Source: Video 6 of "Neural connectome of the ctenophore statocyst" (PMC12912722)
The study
The authors reconstruct the cells and synapses of the aboral organ, the gravity sensor of the comb jelly Mnemiopsis leidyi, by volume electron microscopy, and film the balancer cilia that support its statolith in live larvae.

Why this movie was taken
It is one of a set comparing balancers seen in two orthogonal views; this one is the tentacular plane, where Q1 and Q4, or Q2 and Q3, are imaged together. A 5-day-old cydippid larva is held under a coverslip, aboral organ up, within 20° of vertical, on a microscope with a vertical stage. Left panel: DIC under 850 nm strobed light, no fluorescent marker; the statolith of lithocytes sits on the balancer cilia inside a dome of cilia; by analogy with the paper's figure, arrowheads mark the two balancers analysed. Right panel: kymographs of the two balancers, time running downwards (arrow, 2 s), labelled "arrest", meaning a stop of beating; per the caption a white line marks the current time. Recorded at 100 frames per second, played at 0.3× speed. Scale bar 50 µm.

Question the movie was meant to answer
How does the beating of the two balancers change over time, and how do the two sides compare in timing?

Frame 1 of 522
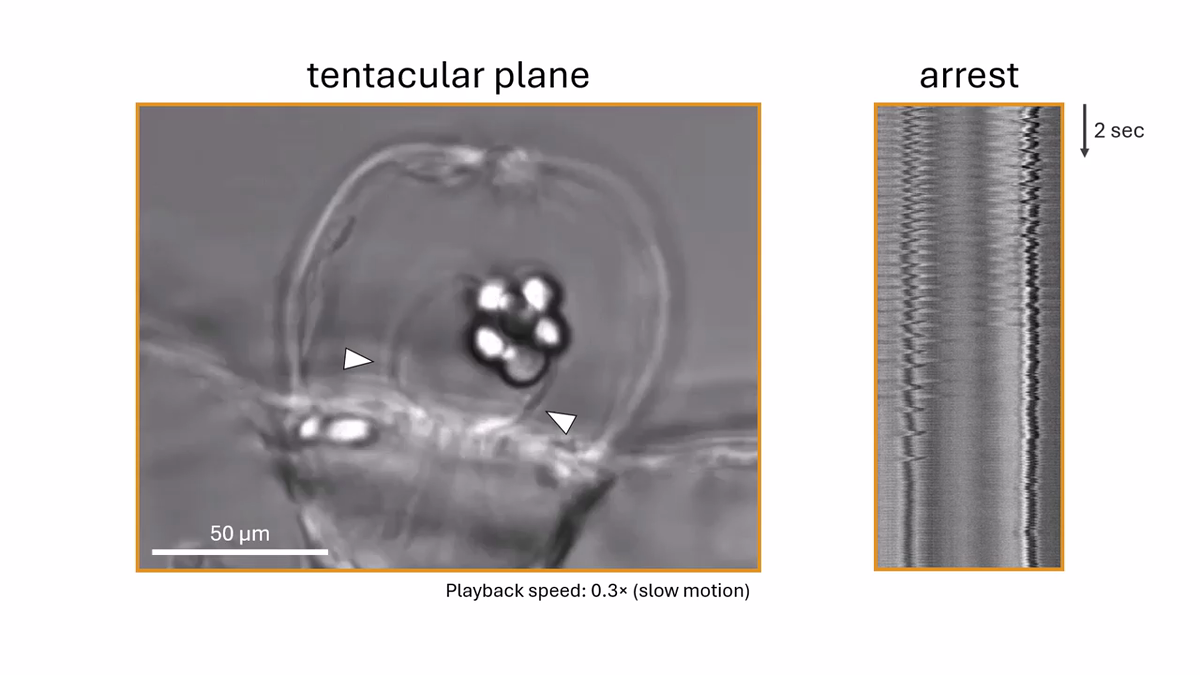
The aboral organ of this larva is a gravity sensor: a statolith, a cluster of mineral-bearing lithocytes, rests on compound cilia called balancers inside a ciliary dome. Work on ctenophores shows four balancers, one per body quadrant, each built from the cilia of a group of balancer cells. Each is both spring and pacemaker: its beat drives a ciliated groove and comb rows, and tilting changes the load it carries and hence its beat rate, so the animal can reorient. The aboral nerve net synapses on balancer cells, so it could adjust or stop the beat beyond what load alone dictates. Filming two balancers, Q1 and Q4 or Q2 and Q3, tests whether they change together.

Here the dome is closed and the refractile lithocytes are held above the epithelial floor. They sit nearer one balancer, which appears short and steep beneath them, while the other arcs across a wider gap, so loading may be unequal. Bright bodies within the floor at the dome's edge are probably lithocytes still developing. A still cannot show beating, but the kymograph, which already displays the whole record, begins with oscillating traces on both sides, so both balancers are active now. Further down, the oscillations weaken into the labelled arrest.

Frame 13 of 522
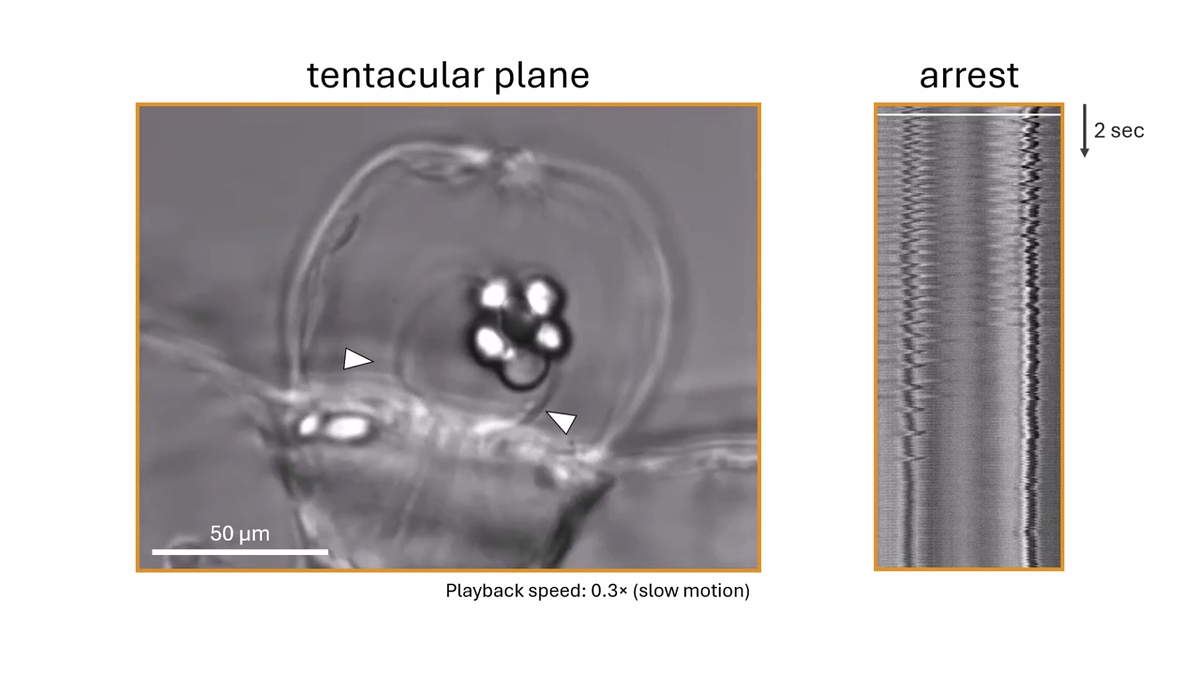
Both balancers are beating actively while still holding up the statolith. The loaded balancer starts with its lower shaft lying shallow over the floor and swings up to a steeper pose almost at once, a shift of about 3 µm near its base. The freer balancer then bends inward, its base bulging over the floor, returns to its outer arc and begins to bend inward again by the end. It has thus made one full beat in about 0.3 s by the kymograph's scale. That scale needs care: its 2 s mark spans about 60 frames, which is 2 s of playback, so at the stated 100 frames per second the true times would be 0.3 times those I give.

The lithocytes shift by only a small fraction of their diameter and stay together. The cilia therefore bend under the load without throwing it about, as a flexible, beating support should. Dynein-driven sliding of microtubules within each bundled cilium probably powers the bending, while the bundle's elasticity carries the weight. The dome and floor look essentially unchanged, so neither collapse nor tilt is evident. This stretch serves as the active baseline.

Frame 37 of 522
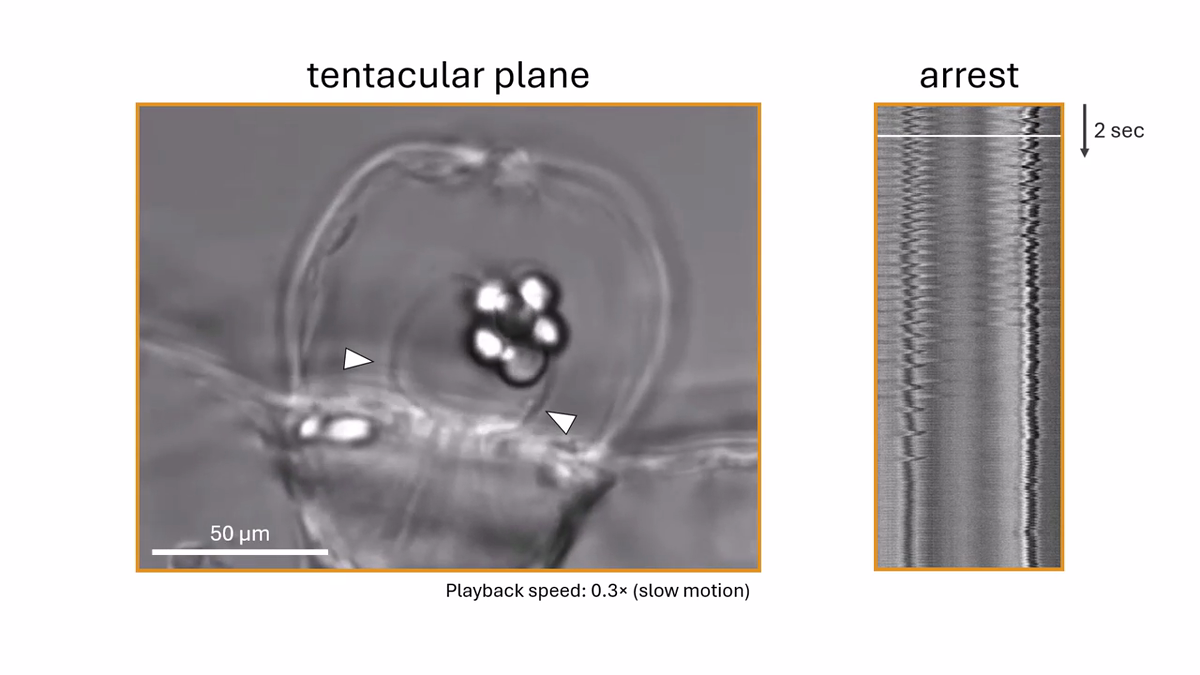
Both balancers are in sustained beating, but not at the same pace. In about 0.8 s by the kymograph's scale the freer balancer bends inward three times, roughly every 0.3 s. The loaded balancer makes only two large strokes, in which its lower shaft sweeps inward to lie shallow along the floor, and it merely flexes during its partner's middle stroke. Its first large stroke follows just behind its partner's; its second falls together with one. A shared beat is therefore not established: the loaded side may run at about half the rate.

The loaded balancer moves most obviously near its base, perhaps because the statolith restrains its tip. The lithocyte cluster rocks by only a micron or so, so the ciliary strokes do reach the load but are mostly absorbed. A heavier load, a slower pacemaker on that side or different neural drive could each halve the rate, and these poses cannot separate them. Neither side shows any sign of arrest.

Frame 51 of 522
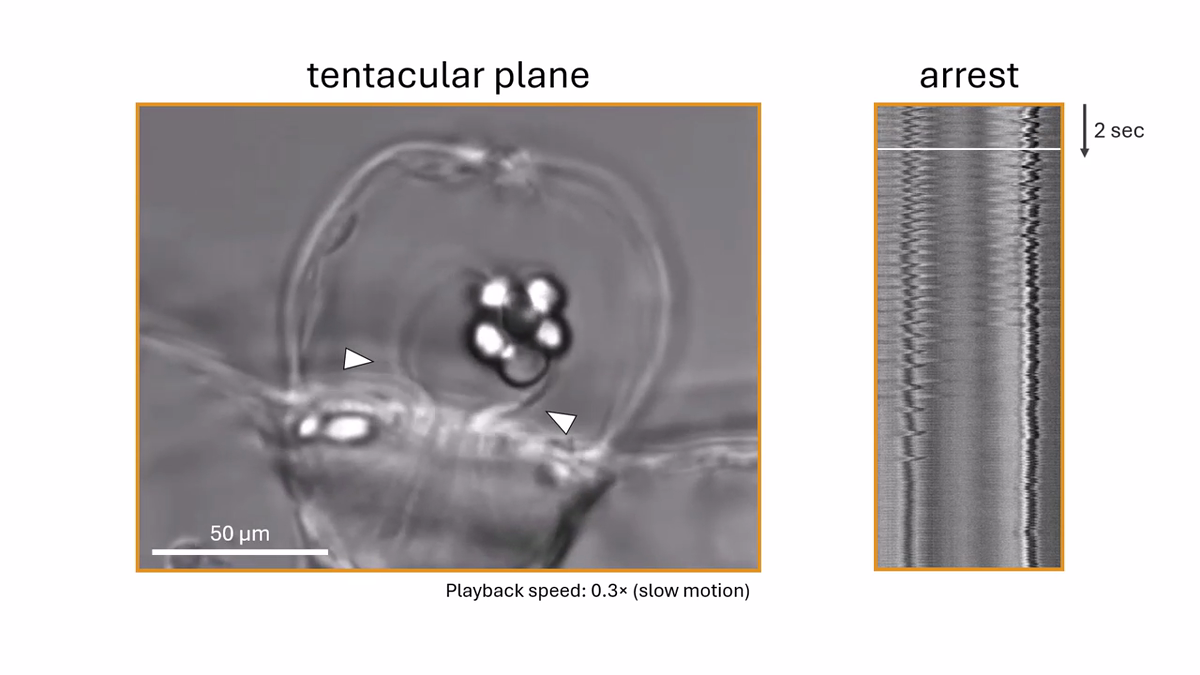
The freer balancer strokes twice in about 0.5 s, while the loaded balancer makes one large stroke, together with the second. During the first, the freer balancer bulges over the floor and its partner stays steep, with only a slight flexing. At the second, the loaded shaft flattens into its shallow, strongly curved pose just as the freer balancer bends inward. The two can therefore coincide without matching beat for beat. The freer side repeats every 0.3 s or so, near 3 Hz by the kymograph's scale, and the loaded side about half as often.

The statolith's upper lithocytes tip about 1.5 µm toward the loaded side in this last stroke, while the lower ones move less. The load is thus rocked rather than carried along.

A two-to-one relation could arise if each side has its own pacemaker, or if a common signal triggers the loaded side only on every second beat. With strokes still large on both sides, nothing yet hints at the coming arrest.

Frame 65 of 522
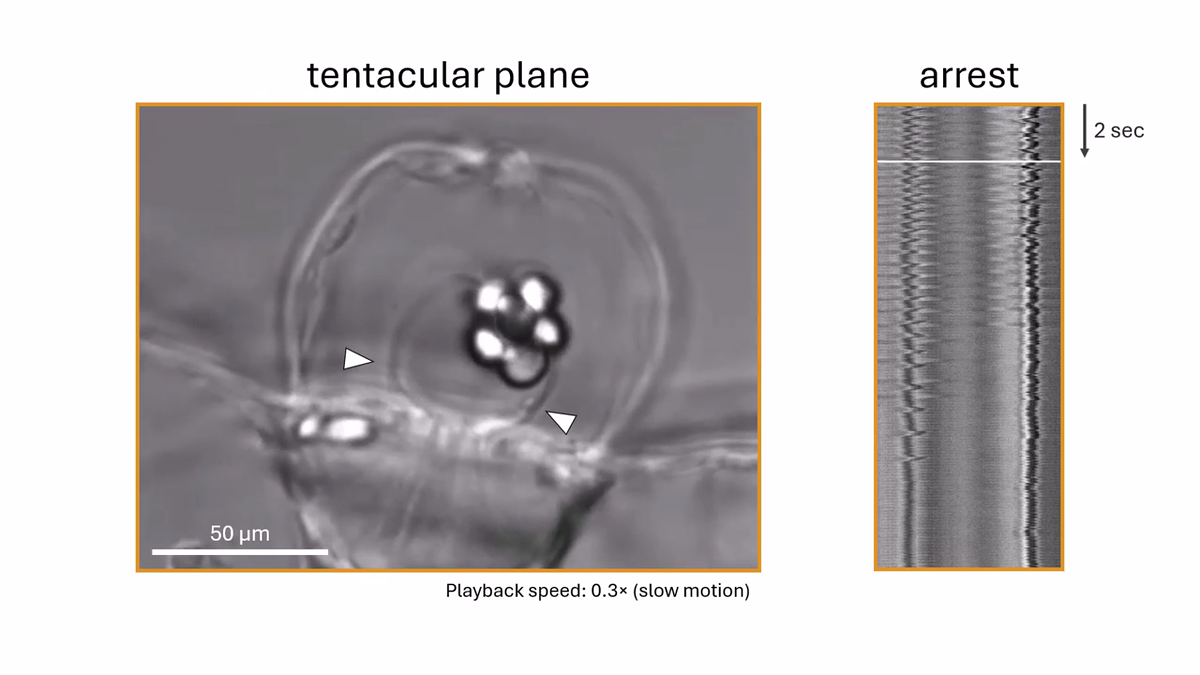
The freer balancer beats on alone for one stroke while the loaded balancer stays up. At the start both are inward, and both swing out within about 0.1 s. The freer balancer bends inward again about 0.3 s after its first stroke and recovers, but its partner keeps its steep pose throughout. The loaded side has again skipped a large stroke, as it did in the preceding interval.

The freer balancer's cycle has a clear form: it snaps inward, holds the bulge over the floor for about 0.1 s, springs back to its outer arc just as quickly, then waits there for the rest of the beat. Both snaps take only a few hundredths of a second, so they are the active or elastic part of the cycle and the outer pose is its rest.

The statolith's upper lithocytes tip about 1.5 µm toward the loaded side during the freer balancer's inward stroke and swing back in its outer pose, while the lower ones move less. The freer stroke therefore pushes the load, yet this push does not make the loaded balancer fire.

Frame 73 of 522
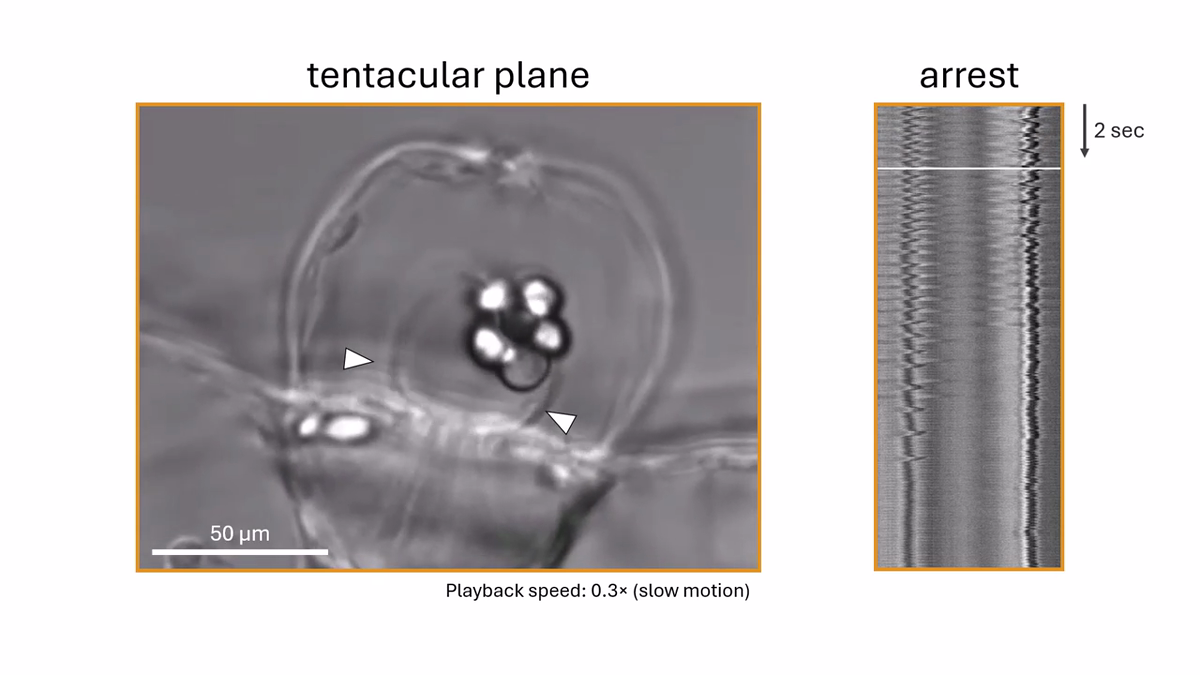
Both balancers stroke inward in this beat, the loaded one slightly first. The loaded balancer's shaft lies shallow along the floor, and the freer balancer's base bulges over the epithelium about 0.07 s later. By the end, the loaded shaft rises steeply while its partner returns to a smooth outer arc. The freer balancer keeps its rhythm near 3 Hz; for the loaded one this is its first large stroke since about two of its partner's beats ago. In its earlier large strokes it trailed its partner or coincided with it, and now it leads, which suggests that its timing slides rather than staying locked.

The upper lithocytes move about 1 µm toward the loaded side by the end. Bundle elasticity, the two unseen balancers and fluid drag could all delay or alter the load's response. Stroke size shows no clear decline on either side.

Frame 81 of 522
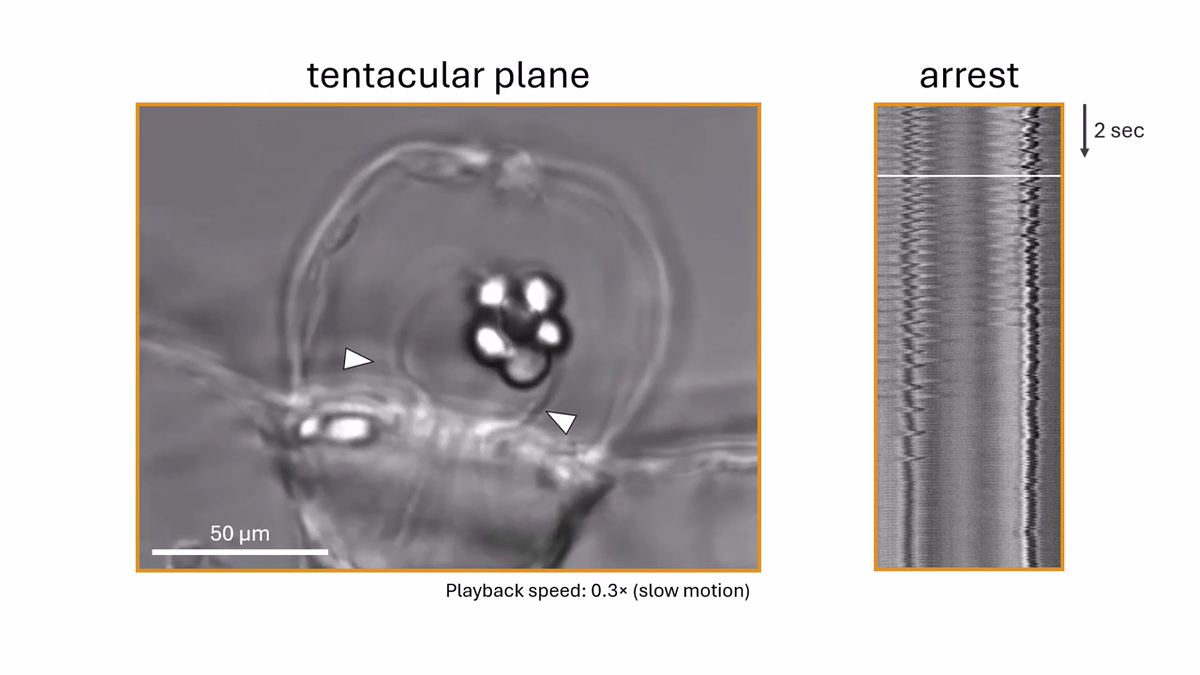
The freer balancer makes its next stroke alone. It holds its smooth outer arc for roughly the first half of this 0.27 s interval, then snaps inward, its lower part bulging over the floor as its mid-arc moves in slightly. The loaded balancer stays steep beneath the statolith through that stroke, flexing only a little. It is again missing from every second beat of its partner, so a single lag between two equal rhythms cannot describe the pair.

The lithocytes shift by about a micron or less. The fast bend forms near the freer balancer's base and is probably absorbed mostly by the compliant shaft above. That its stroke fails to set off the loaded side argues against simple mechanical triggering through the statolith. A slower pacemaker on the loaded side, or a load that lengthens its recovery, would fit. Stroke strength on the freer side shows no lasting decline.

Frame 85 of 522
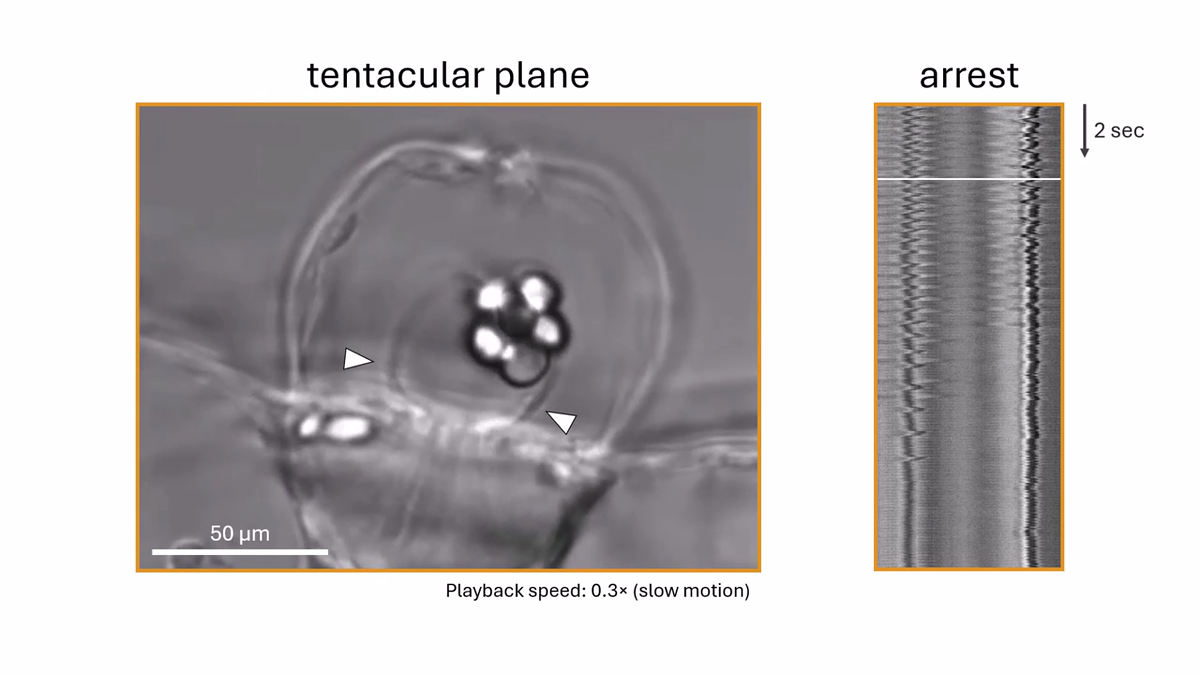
The freer balancer is recovering from its inward stroke as the loaded balancer begins to move in for its own. The freer balancer's low bulge over the floor flattens within about 0.07 s, and the shaft is back in its smooth outer arc by the end. The motion is largest near the base, but the return is too fast here to show a bend travelling toward the tip. Stored elasticity probably contributes to this quick return.

Meanwhile the loaded shaft's base starts to shift inward over the floor, by about 1–2 µm. The loaded balancer therefore starts its stroke while its partner is resting, so its partner's inward pose does not directly accompany the start.

The upper lithocytes shift less than a micron, again showing that little of either stroke reaches the load. Both sides remain active.

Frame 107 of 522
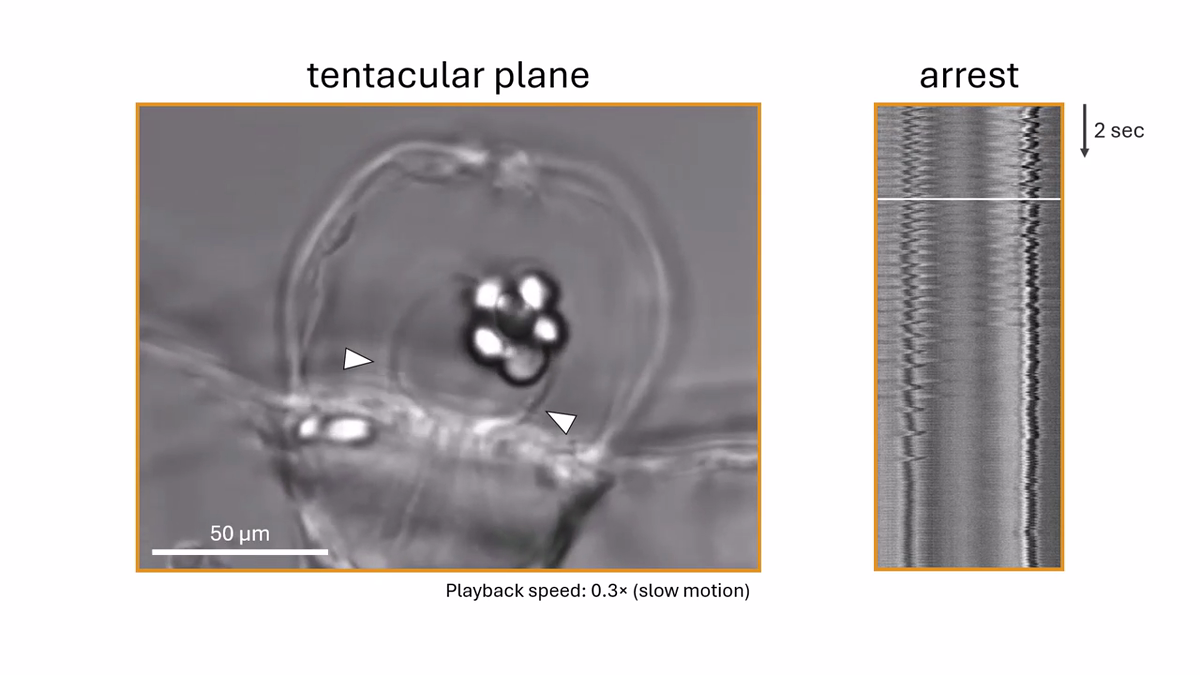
The freer balancer strokes twice and the loaded balancer once in about 0.7 s, so the two-to-one pattern persists. The loaded shaft first sweeps inward, farther than in its earlier strokes, and lies shallow and distinct along the floor. Its partner begins to bend inward just after, so the strokes overlap with the loaded side leading by well under 0.1 s. The loaded shaft then springs back steeply. About 0.35 s after its first stroke the freer balancer bends inward again, and this time the loaded side only flexes. By the end the loaded base may be starting inward once more.

The statolith rocks by about 1.5 µm, and its lowest lithocyte changes from clear to grey. Dome cells and floor change appearance too, so the larva probably also shifted slightly through focus.

The freer balancer's beat has lengthened only slightly, from about 0.30 to 0.35 s, too little to call a slowing.

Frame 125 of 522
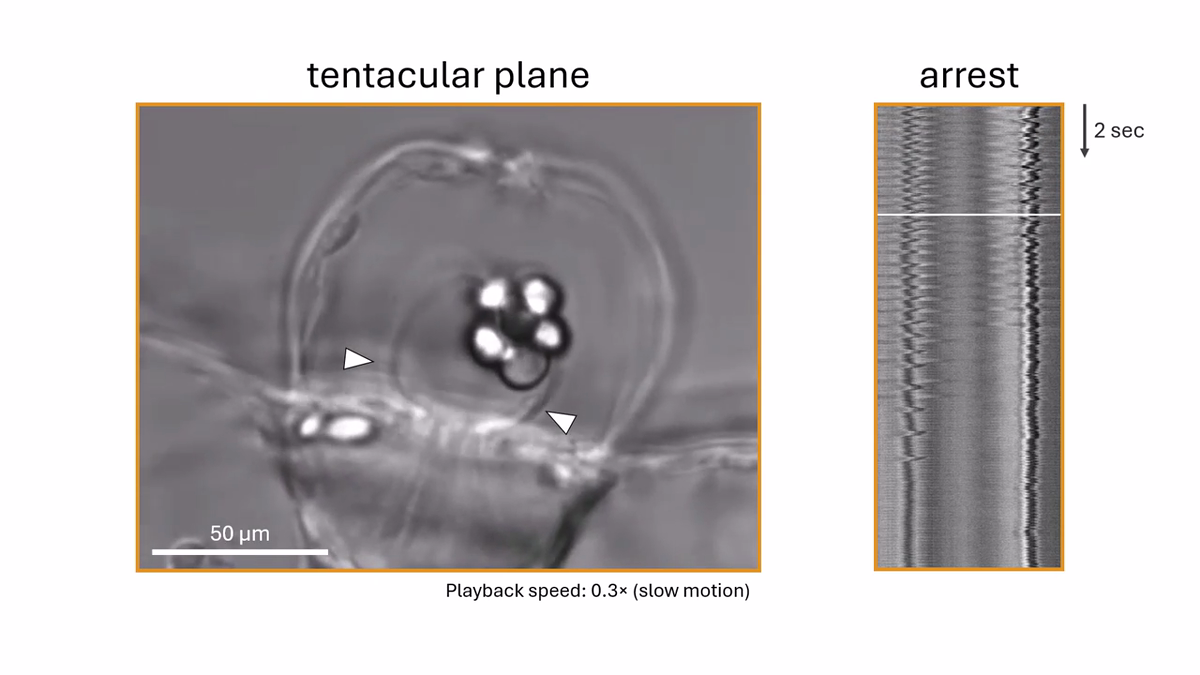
The freer balancer completes two strokes in about 0.6 s, and the loaded balancer joins only the first at full size. At that stroke the loaded shaft flattens into a sharp, shallow curve and the freer balancer bends inward about 0.07 s later, its lower part bulging over the floor. Both then return. The freer balancer bends again about 0.3 s after, and the loaded base barely flexes. That weak second bend is not a decline, because every second stroke has been weak or absent on this side from the start.

The statolith shifts by less than about 1 µm. Its lowest lithocyte turns clear again and the dome's detail changes with it, which supports a small, reversible shift through focus. The beat ran through that disturbance unchanged, so a slight movement of the larva need not disturb the pacemakers. Neither side is arrested.

